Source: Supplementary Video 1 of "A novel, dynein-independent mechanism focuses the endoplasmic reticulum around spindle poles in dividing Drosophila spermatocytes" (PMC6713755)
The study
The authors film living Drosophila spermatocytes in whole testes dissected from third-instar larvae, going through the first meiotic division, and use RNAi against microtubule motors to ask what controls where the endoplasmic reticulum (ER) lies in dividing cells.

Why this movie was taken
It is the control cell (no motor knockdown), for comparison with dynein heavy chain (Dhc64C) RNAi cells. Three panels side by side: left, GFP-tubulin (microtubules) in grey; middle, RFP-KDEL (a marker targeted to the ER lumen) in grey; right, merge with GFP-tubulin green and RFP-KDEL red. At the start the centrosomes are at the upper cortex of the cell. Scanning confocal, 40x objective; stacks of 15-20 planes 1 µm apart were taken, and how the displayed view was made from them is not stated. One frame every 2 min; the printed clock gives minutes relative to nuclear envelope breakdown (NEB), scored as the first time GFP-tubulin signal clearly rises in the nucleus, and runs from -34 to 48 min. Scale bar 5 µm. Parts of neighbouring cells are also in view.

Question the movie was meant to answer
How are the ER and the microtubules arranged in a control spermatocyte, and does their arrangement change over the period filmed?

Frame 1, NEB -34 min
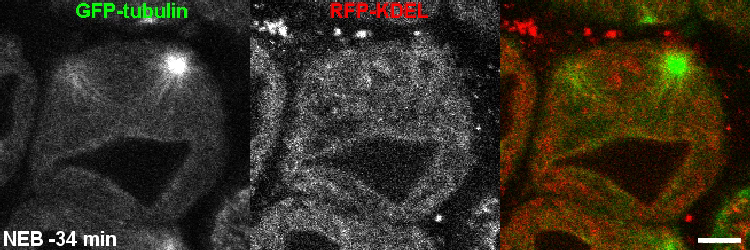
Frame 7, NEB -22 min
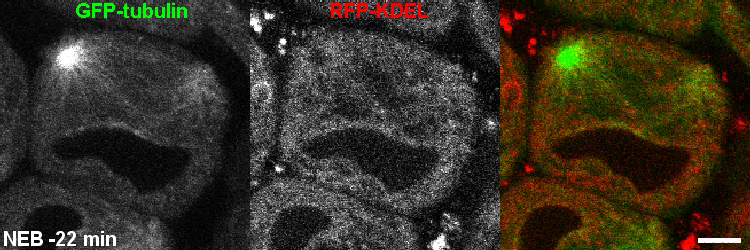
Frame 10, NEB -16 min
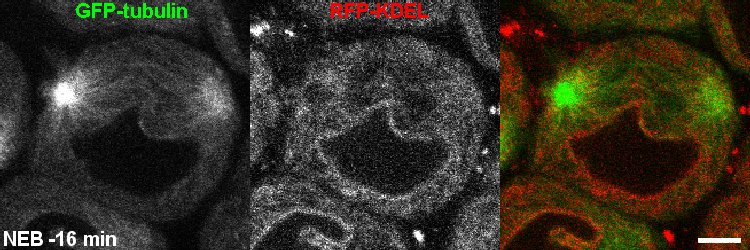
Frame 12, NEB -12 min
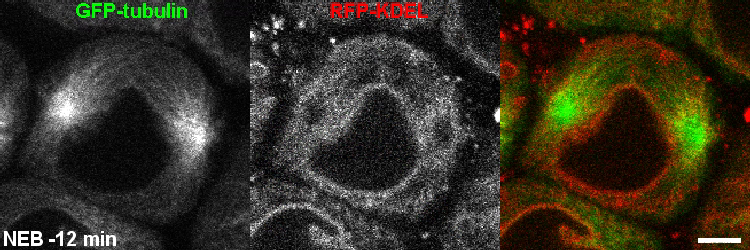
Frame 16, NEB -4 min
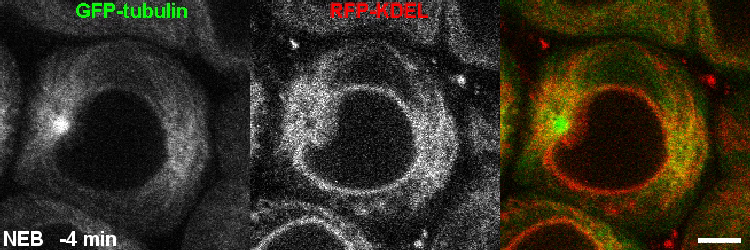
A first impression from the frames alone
ER gathers while the first aster's bright microtubule focus shrinks, not while it is strongest. Seen: the first aster is large and very bright from about -32 to -12 min, while RFP-KDEL stays almost evenly spread. Flank ER starts to brighten at -14 to -12 min and keeps brightening to 0 min, while the aster focus becomes clearly smaller and dimmer (-6 to 0 min). The notes stress that ER gathering comes late, but not that the two signals change in opposite directions. Inference: microtubule quantity at the aster is probably not limiting for ER recruitment. A change in ER-microtubule attachment, motor activity or cell-cycle state could be. The aster focus saturates the display, and leaving the plane could also make it look smaller.

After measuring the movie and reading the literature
ER gathers while nearby microtubule asters dim
In the last ten to twelve minutes before the nuclear envelope opens, all three microtubule asters that could be measured (in two fly spermatocytes, one normal and one lacking dynein) became dimmer in the optical plane shown while the endoplasmic reticulum (ER) gathered around them, so a steadily growing mass of microtubules is probably not what pulls the ER in, though the cause was not tested.

The decisive test, tubulin summed over whole asters in unsaturated stacks, cannot be run on these movies. What follows is one optical plane, three asters, two cells.

Before meiosis I, the spermatocyte has two asters under the cortex and ER through its cytoplasm. The first reader saw ER gather around the centrosomes while the bright microtubule focus shrank. That holds in 3 of 3 measurable asters from about -14 min to envelope breakdown: both in the control cell and one in the dynein-depleted cell. ER around the control cell's left centrosome rises from 1.5 to 3.4 times distant cytoplasm between -12 and 0 as the focus radius falls from 2.4 to 1.4 µm. Bleaching is unlikely in the control movie, and the loss starts before tubulin enters the nucleus. A focal shift remains possible.

Several measurements go against the first reading. ER starts gathering when aster tubulin is at its maximum, not during decline, in both control asters, so a threshold amount could still be the trigger. The outer aster stays level while ER gathers in only 1 of 3 asters; in the other two it falls as well. After envelope breakdown the opposition disappears in all three, and core tubulin recovers in two. The two processes therefore look separately timed. An ER-free hole that fills as the focus narrows is clear in one aster, brief in the second and absent in the dynein-depleted cell, so I withdraw crowding as a general account.

In the measured dynein-depleted cell, strong asters stand without ER for over twenty minutes before ER runs up to them. A strong aster is therefore not sufficient, while colchicine shows that microtubules are necessary. Video 2 repeats the ER timing but has no tubulin label.

The best reading is a change in ER attachment or transport set by cell-cycle state. This is inference: no kinase, motor or attachment was measured, and the paper's Cyclin B images stay high from late interphase, so its level alone cannot time the change. The source paper already plots the ER curve for this cell and proposes an M-phase-specific mechanism. In the figures viewed it does not quantify tubulin. Its predecessor left open whether more microtubules or a new link recruits ER. In human cells, centrosomal tubulin rises until the envelope opens, so earlier loss would be unusual. What is new is only the tubulin trend and its direction: a modest lead for whole stacks.

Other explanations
1. Focal shift. For: single plane; the right aster comes in and out before -14; the Video 3 focus is unclear about -6 to +4. Against: the left focus stays near display maximum (inner grey 225-236 at -4 to 0) and fine detail does not fall; 3 of 3 asters decline together. Likelihood 0.3 as main cause of the dimming.
2. Microtubule amount triggers gathering past a threshold. For: ER onset at peak summed tubulin in both Video 1 asters. Against: ER keeps rising through the decline; ER-free strong asters in Video 3. Likelihood 0.2.
3. Dilution of free tubulin into the nucleus. Against: nuclear GFP is flat until -4. Likelihood 0.05 as start of the decline.
4. Crowding: a dense core excludes ER and lets it in when it shrinks, or incoming ER reduces the core. For: the left hole fills as the focus narrows. Against: no hole in Video 3, the right hole is brief, and the left hole does not reopen when tubulin recovers. Likelihood 0.1 as contributor.
5. Bleaching or display scaling. Against: stable field mean in Video 1 and later recovery. Not excluded as part of the Video 3 decline. Likelihood 0.05 for Video 1.

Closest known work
Nearest: PMC6713755 (source, opened): same cell, ER curve and the M-phase-specific mechanism. New here: only the tubulin measurement and its opposite direction before NEB.
PMC4554919 (opened): same laboratory; leaves open whether more centrosomal microtubules or a new mitotic link recruits ER; its Fig. 6 model ties ER amount to astral density. The present trend bears on that choice but does not settle it.
PMC5778756 (opened): human cells; centrosomal tubulin rises from about 16 min before envelope permeabilisation, and polymer drops at it. Here the core falls earlier.
PMC4331435 (opened): fly embryo; ER gathering needs mitotic cyclins and follows tubulin entry.
PMC10690056 (opened): fly embryo; ER build-up correlates negatively with spindle length/intensity after Rab1 loss; a perturbation.
PMC317275, PMC4042853 (opened, passages only): spermatocyte asters; passages read do not quantify aster loss before NEB.
PMC13337110, PMC13380966 (abstract openings only): CDK1-phosphorylated RTN4 and pericentrosomal ER in human cells; ER membrane round worm centrosomes.

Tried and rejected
Watershed outlines failed; hand polygons used. Neighbour patches were unusable as a bleaching control; whole-field means used. Video 3 left aster discarded. Dilution into the nucleus rejected as the start of the decline. Strict inverse coupling rejected: lost after NEB in all three asters. A level outer aster as a general rule rejected: 1 of 3. ER hole-filling as a general rule rejected: absent in Video 3.

